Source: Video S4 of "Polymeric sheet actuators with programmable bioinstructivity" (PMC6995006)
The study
The authors grow human adipose-derived stem cells (hADSCs) on polymer sheets and test how temperature change and mechanical deformation, alone or together, affect the cells. A programmed sheet (p-SMPA) is designed to change shape reversibly when cycled between 37 and 10 °C; a non-programmed sheet (np-SMPA) is designed to deliver the temperature change without the mechanical stimulus.

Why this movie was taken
It is the non-programmed control, to compare with a matching movie of cells on a programmed sheet. Living hADSCs on an np-SMPA sheet in growth medium are exposed to cyclic temperature change. The cells are stained with CFSE (green), a general cell dye used here to show cell shape; it is not a calcium reporter. Single panel, inverted fluorescence microscope, one image every 20 s for 30 min. The upper-left label gives the temperature phase (for example "Cooling" or "37 °C"); the upper-right label "ΔT+ Δε-" means temperature change, no programmed strain. No clock is printed. Scale bar 50 µm.

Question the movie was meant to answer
Do the shape and dimensions of cells on a non-programmed sheet change during temperature cycling, and if so when and in which direction?

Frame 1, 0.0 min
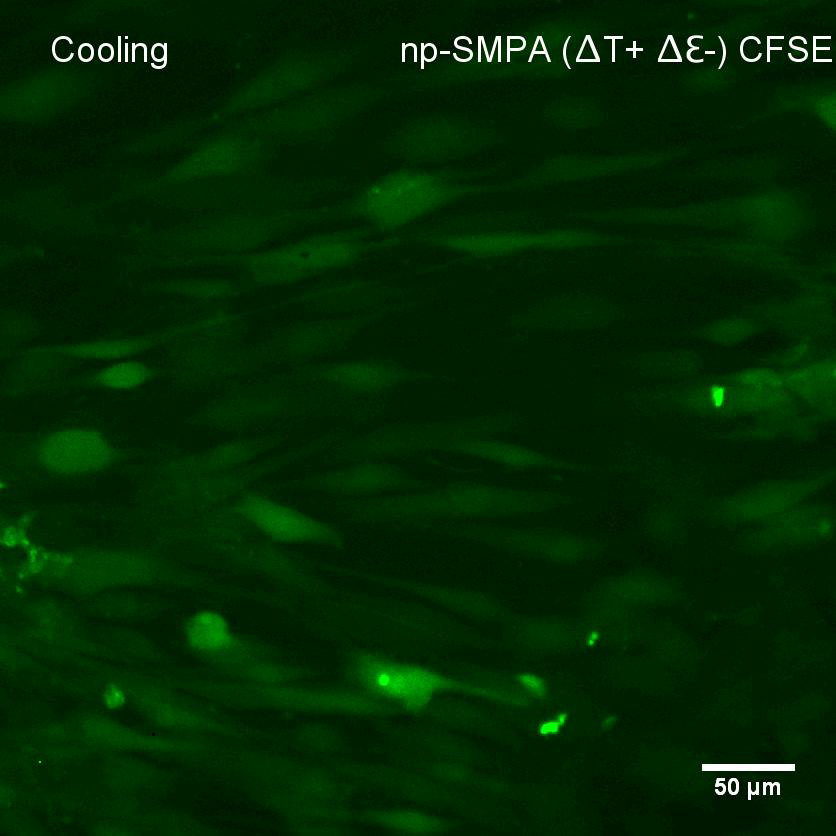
The hADSCs are adherent mesenchymal cells that normally hold a spread, spindle shape by balancing actomyosin tension against integrin adhesions to the sheet, with microtubules and membrane-cortex mechanics also contributing. CFSE enters living cells, is cleaved by esterases and binds covalently to intracellular proteins, so it reports where the cell body lies, while differences in brightness mostly reflect dye load and cell thickness.

Cycling toward 10 °C should slow myosin ATPase activity and ion pumping, stiffen membranes and, as known from other mammalian cells, destabilise microtubules. Each could alter cell shape or volume. Because this sheet has no programmed strain, any shape change would point to temperature itself rather than to the sheet stretching or shortening the cells through their adhesions.

At the start, labelled as cooling, most cells are elongated with tapering processes and lie roughly parallel in a dense layer, so they are well attached and polarised. A few are compact: the round cell in the lower left could be weakly attached, in mitosis or dying, and the dye alone cannot tell these apart. The small, intense bodies are probably dead-cell fragments or dye aggregates. Many cells lie out of focus, so sharp-edged spindles will give the most reliable dimensions. This single frame is the baseline and shows no response yet.

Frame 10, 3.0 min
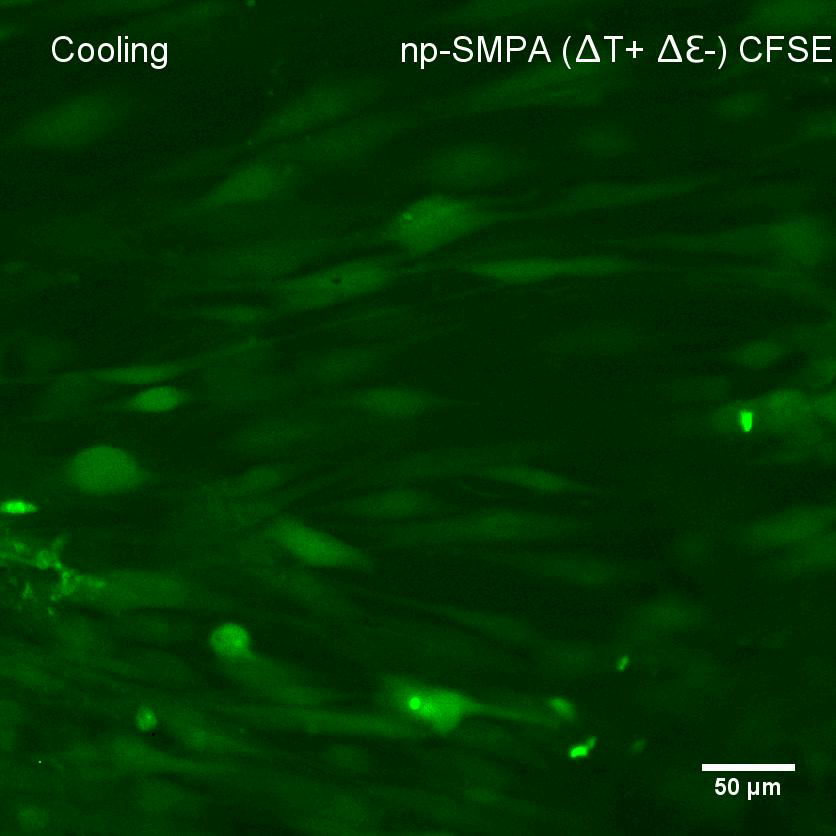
The spread hADSCs are holding their shape through the first three minutes of cooling. The slender spindle in the upper layer still spans about 90 µm, the oblique one in the centre-left about 60 µm, and both keep their tapered ends. Nearly all cells shift together by about 20 µm, so this is the sheet or stage moving with temperature rather than migration. Their mutual spacing also shrinks evenly by about 0.7%, probably thermal contraction of the sheet; on one cell that is under 1 µm. Softened edges near 1.3 min recover by 1.7 min, so that is focus drift and not swelling.

The adhesions and cortical tension therefore seem to persist. Slower myosin cycling need not lengthen a cell quickly if tension is already held by bound crosslinks and adhesions, though the temperature actually reached is unknown.

The round cell is the exception. Its outline contracts from about 26 × 21 to 24 × 18 µm, roughly a quarter of its area, and it moves about 8 µm relative to its neighbours, leaving a narrow neck toward the faint elongated body. This could be partial rounding and recoil of a weakly attached cell, or contraction after microtubule loss, which rounds some other cells when caused by drugs (PMC7399486). Changing focus could exaggerate the shrinkage but hardly the displacement. CFSE brightens in cells and background alike, so dye uptake is not the cause.

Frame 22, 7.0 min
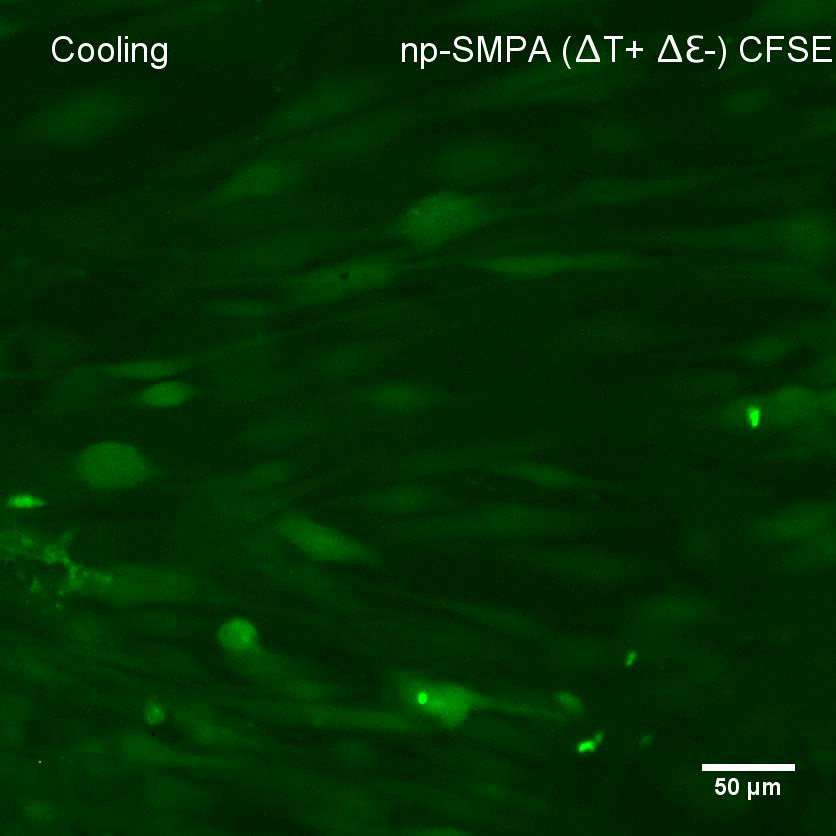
The spread hADSCs still show no measurable shape response to continued cooling. The slender upper spindle remains about 90 µm long, the oblique cell about 60 µm, and both keep their tapered ends, so neither adhesion release nor a large volume change is evident. If cooling has slowed myosin or loosened microtubules, the remaining actin crosslinks and adhesions are probably enough to hold these cells spread.

The whole layer, dead fragments included, moves together by only about 5 µm, against 20 µm earlier, and its even contraction levels off at about 0.8% of the starting spacing. Both fit a sheet that is settling thermally.

The round cell now travels with its neighbours, stays about 22 to 23 µm across and keeps its 8 µm offset. Its early contraction and shift therefore stopped without detachment, and because the offset remains while the layer nearly stops, it was not a passing drag from the drift.

Most of the CFSE dimming falls between about 4 and 5 min, in cells and background together, which points to illumination or optical clarity. The slow fading afterwards is probably bleaching; dye loss from the cells cannot be excluded.

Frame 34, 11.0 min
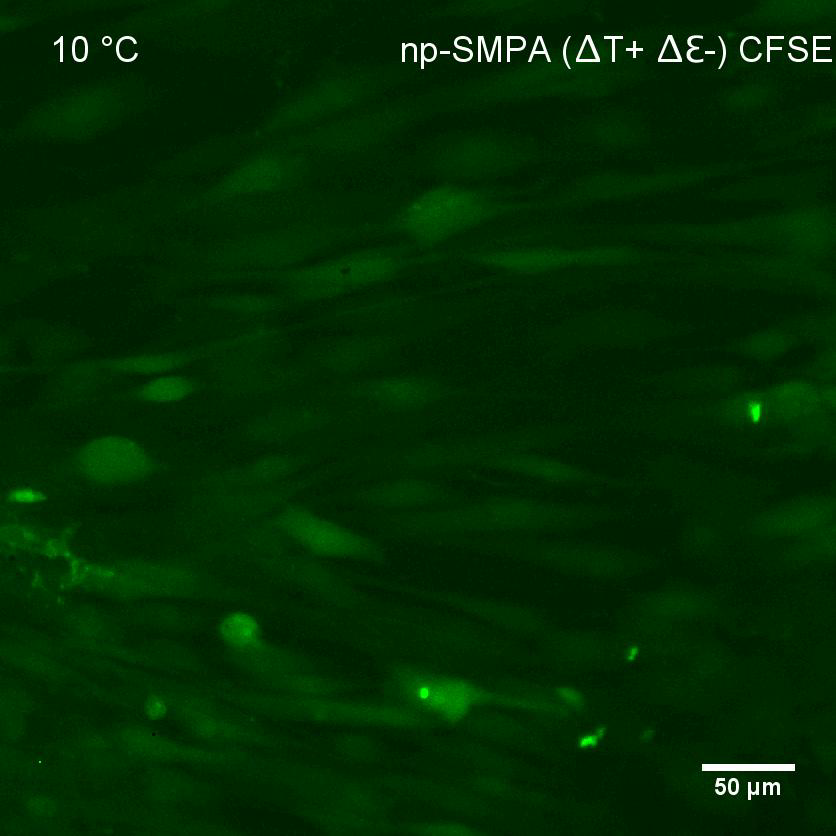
The hADSCs have now reached the 10 °C hold, labelled from about 8 min, and the spread cells keep their shape through its first three minutes. The slender upper spindle still measures about 90 µm and the oblique cell about 60 µm, with the same tapered ends. Arrival at the cold setpoint therefore triggers no visible retraction, blebbing or swelling.

At 10 °C, myosin cycling, ion pumping and adhesion turnover should all be strongly slowed, and microtubules in other mammalian cells often depolymerise. The cells probably stay spread because existing actin bundles and integrin adhesions hold with little ongoing turnover. Any pump-related swelling is too small or too slow to show here, though CFSE outlines would miss changes in cell height.

The round cell remains about 21-22 µm across and keeps its place among its neighbours, so cold has not detached it. Cells and fragments drift together by only about 3 µm, consistent with thermal settling of the sheet or stage.

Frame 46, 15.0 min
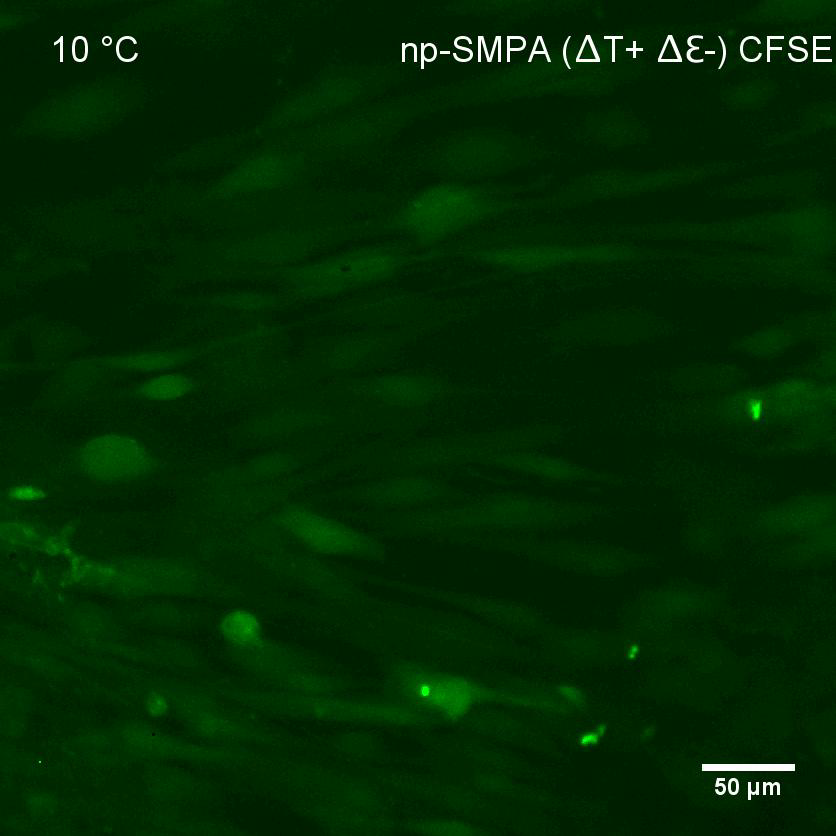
The hADSCs remain essentially static after about seven minutes at the 10 °C setting. The slender upper spindle is still about 85-90 µm long and the oblique cell about 55-60 µm, within the uncertainty of their faint tips, and neither retracts its processes.

This extends the earlier result from arrival in the cold to sustained cold. In other mammalian cells, microtubules can disassemble within minutes at such temperatures. If that is happening here, they are not needed to hold these outlines over this time, and the actin and adhesions already in place probably suffice. CFSE cannot show whether the microtubules have actually gone.

The round cell stays about 21 µm across, without blebbing, detaching, dividing or respreading. Slowed motor and adhesion activity could hold it in this state, but its identity remains unresolved. Cells and fragments shift together by only 1-2 µm, so the sheet or stage has nearly settled.

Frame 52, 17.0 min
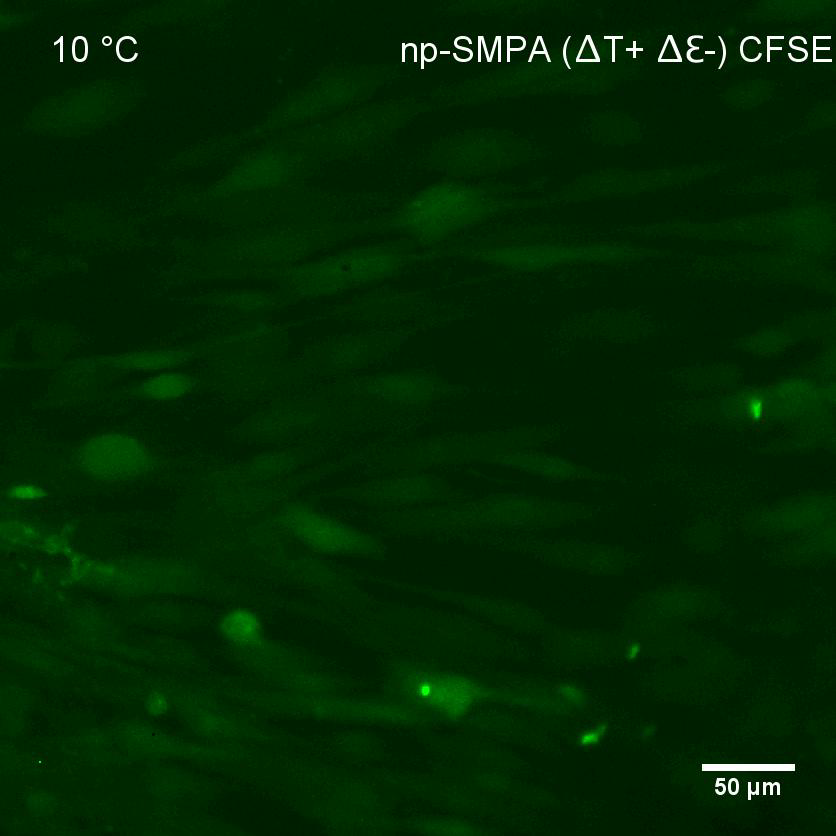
The hADSCs stay static after about nine minutes at the 10 °C setting. The slender upper spindle and the oblique cell keep their lengths and tapered ends, and the round cell remains about 21 µm across without blebbing or detaching. Cells and fragments keep the same spacing and move together by no more than about 1 µm, so no cell is migrating or pulling measurably on its neighbours.

The longer hold makes a slow, cumulative response less likely. If reduced ion pumping were letting the cells gain water, widening or rounding might have begun to show by now, though swelling in height would escape these outlines. The cells probably remain in a low-turnover state, held by existing actin and adhesions. CFSE is marginally fainter in several cells without a change in outline, which fits continued bleaching or a small focal shift better than shrinkage. Whether rewarming restores visible motility is still untested.

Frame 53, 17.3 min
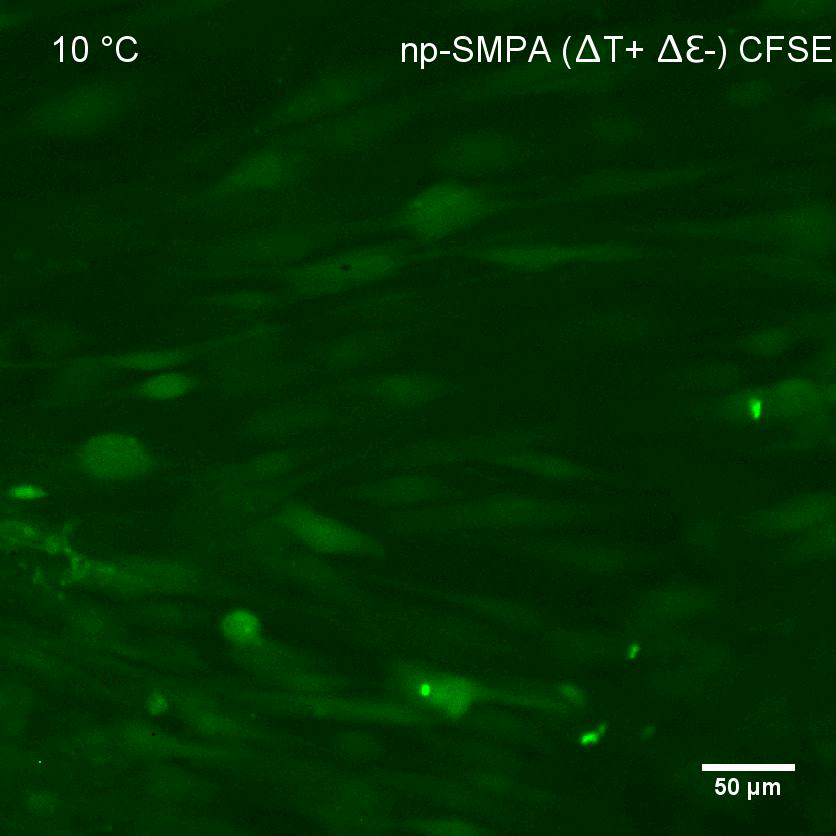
The hADSCs do not change shape over these 20 seconds at the 10 °C setting. The slender upper spindle, the oblique cell and the round cell keep their outlines and positions, so no process extends, retracts or detaches.

CFSE signal rises by roughly 10 to 20% in sharp cells, blurred cells and the background alike. Cells cannot take up and bind dye together in 20 s at this temperature, so illumination or exposure is the likely cause. The extra light makes the oblique and round cells look crisper without any contraction. It does not change the reading of the earlier slow dimming, for which bleaching is still the simplest explanation.

The clearer view shows no blebs on the round cell. Its lower edge joins a faint elongated body through the same narrow neck as before, which could be its own attached process or an underlying neighbour.

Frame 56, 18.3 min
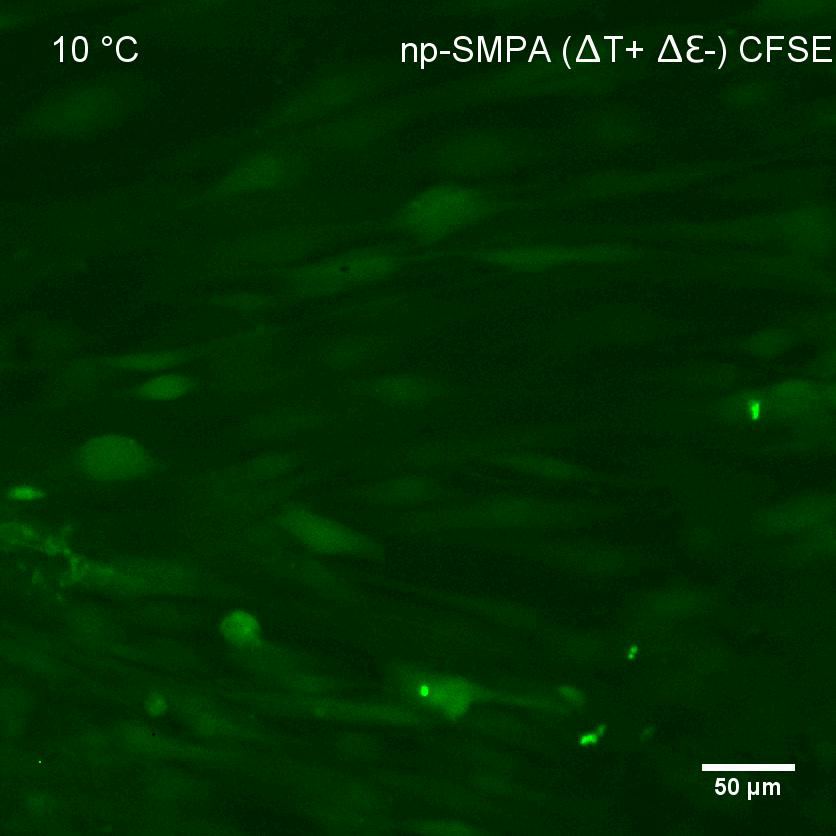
The hADSCs remain static after roughly ten minutes at the 10 °C setting. The upper spindle and the oblique cell keep their lengths and tapered ends, and cells and fragments shift together by only about 1 µm, so no cell is visibly crawling, contracting or letting go. This fits the low-turnover state proposed earlier, in which existing adhesions and actin hold the cells while motor activity is slow, although CFSE shows neither directly.

The round cell stays about 22 to 23 µm across and about 9 µm from its starting place in the layer. The narrow neck where it meets the faint elongated body has lasted since early cooling, when the cell moved away from that body. This makes an attached process more plausible, but overlap with a neighbour would look similar. It is not evidence of respreading, because the cell does not widen.

CFSE and background dim slightly together, so the thin process near the left edge is fainter because of the lighting; it is still in place and has not retracted.

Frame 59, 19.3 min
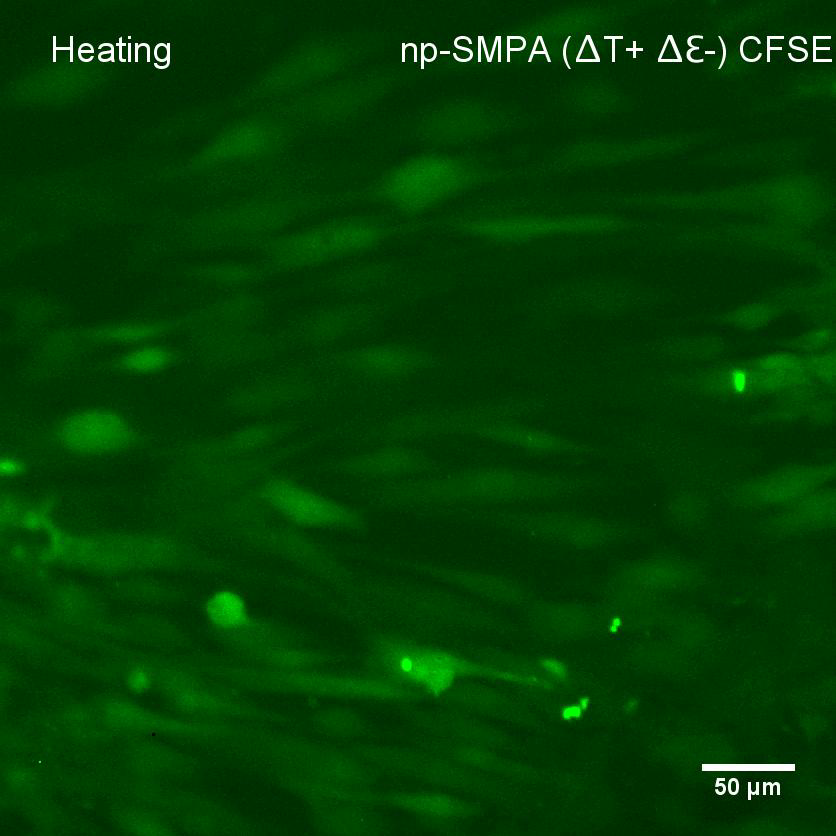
The hADSCs enter rewarming without changing their spread shape. The label changes at 19.0 min, but the layer already starts to move at 18.7 min, so heating may have begun slightly earlier. The upper spindle remains about 90 µm long and the oblique cell about 60 µm. Myosin cycling and adhesion turnover should speed up as the cells warm, but under a minute of heating, to an unknown temperature, is probably too short for visible crawling.

Nearly all cells and fragments shift together by about 17 µm, fastest at the end, so this is thermal motion of the sheet or stage rather than migration. The round cell moves less, and the difference brings it back toward its starting place: its offset from the neighbours halves from about 9 to 4 µm. The displacement made during early cooling is therefore reversing with temperature, which fits an elastic tether or a temperature-sensitive contraction of a loosely attached cell better than migration.

CFSE brightens abruptly in cells, fragments and background, pointing to illumination or exposure rather than cell physiology.

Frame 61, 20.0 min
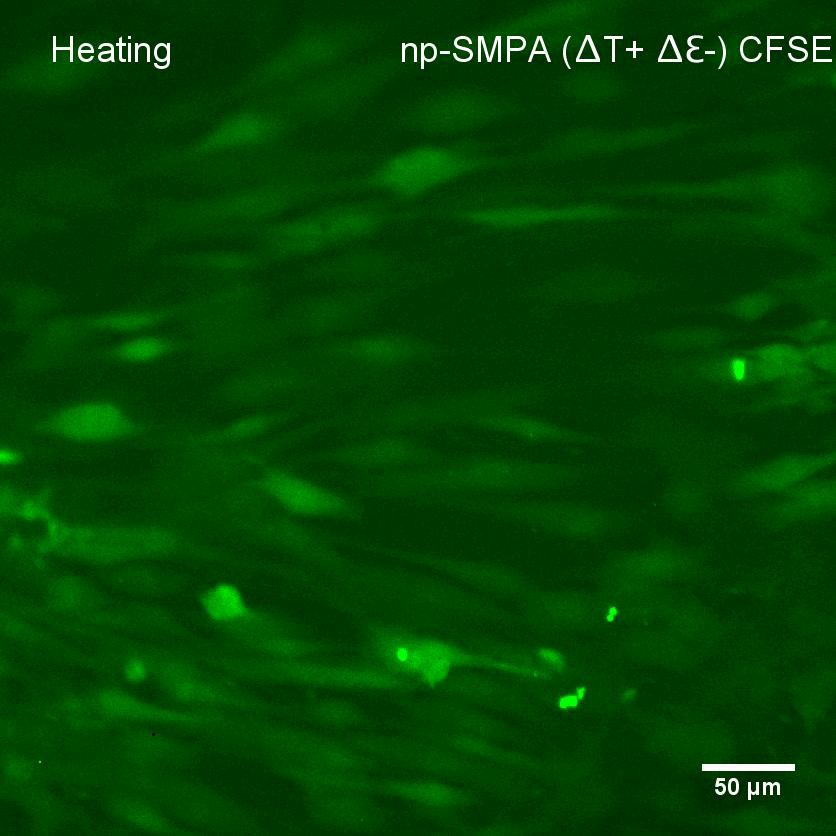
The spread hADSCs still hold their shape as rewarming continues, about a minute after it began. The upper spindle stays near 90 µm, and the oblique cell about 60 µm with its tip within about 1 µm of where it started, so faster myosin cycling and ion pumping, if already returning, have produced no clear contraction or volume change. Cells and fragments move together by about 6 µm, and their spacing returns to its starting value, so the small cold contraction of the layer was reversible.

The round cell is the main candidate response. Its margin becomes angular and its width rises from about 22 to 24 to 25 µm while its offset from the layer falls to about 2 µm. It is thus returning toward both the place and the larger, less regular outline it had before cooling. Renewed protrusion or relaxation of a contracted cell could do this.

Focus also changes: the oval cell near the left edge narrows from about 23 to 20 µm and shows tapered ends abruptly and at both poles, probably more of a spindle coming into view than new processes.

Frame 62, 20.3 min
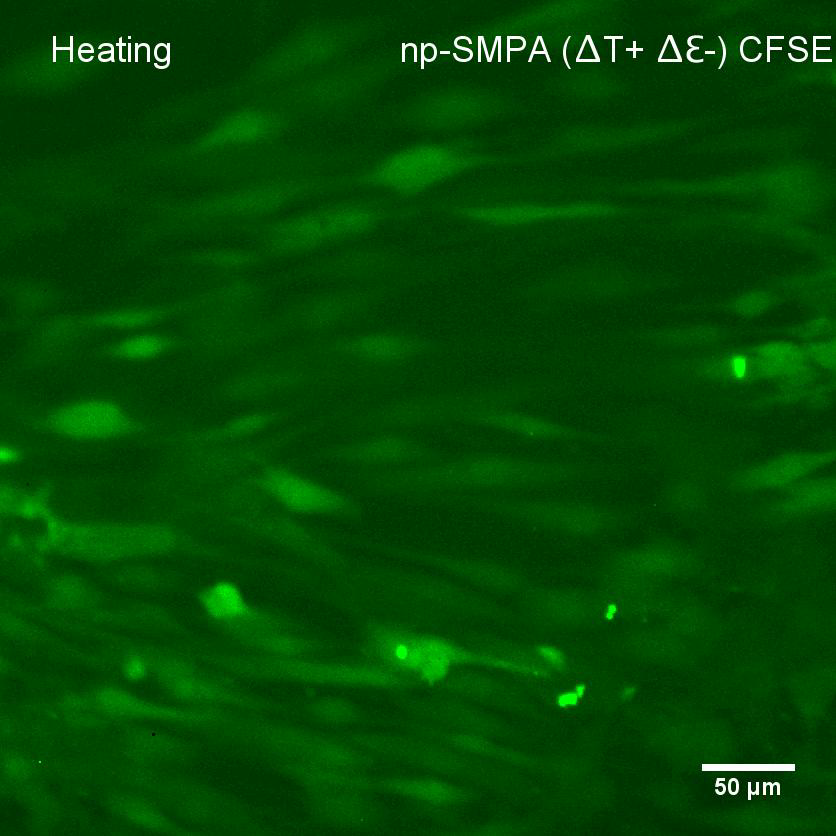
The spread hADSCs remain largely unresponsive as rewarming continues: the slender upper spindle still spans roughly 85-90 µm and the oblique cell about 60 µm, without contraction, swelling or new processes. Neighbouring cells and fragments move together by only about 1-1.5 µm over these 20 s, so the sheet or stage motion that began with heating is slowing.

The round cell keeps its new corners at an unchanged width of about 24 to 25 µm and moves with the layer, about 2 µm from its original place. The quick recovery of position has thus nearly finished, so continuing drag on its attachments is unlikely to shape it further. Early respreading through renewed actin protrusion, or the relaxed outline of a tethered cell, remains possible. The field also brightens slightly in cells and background, so a faint corner would look more pointed without growing. Persistence over one interval is too short to decide.

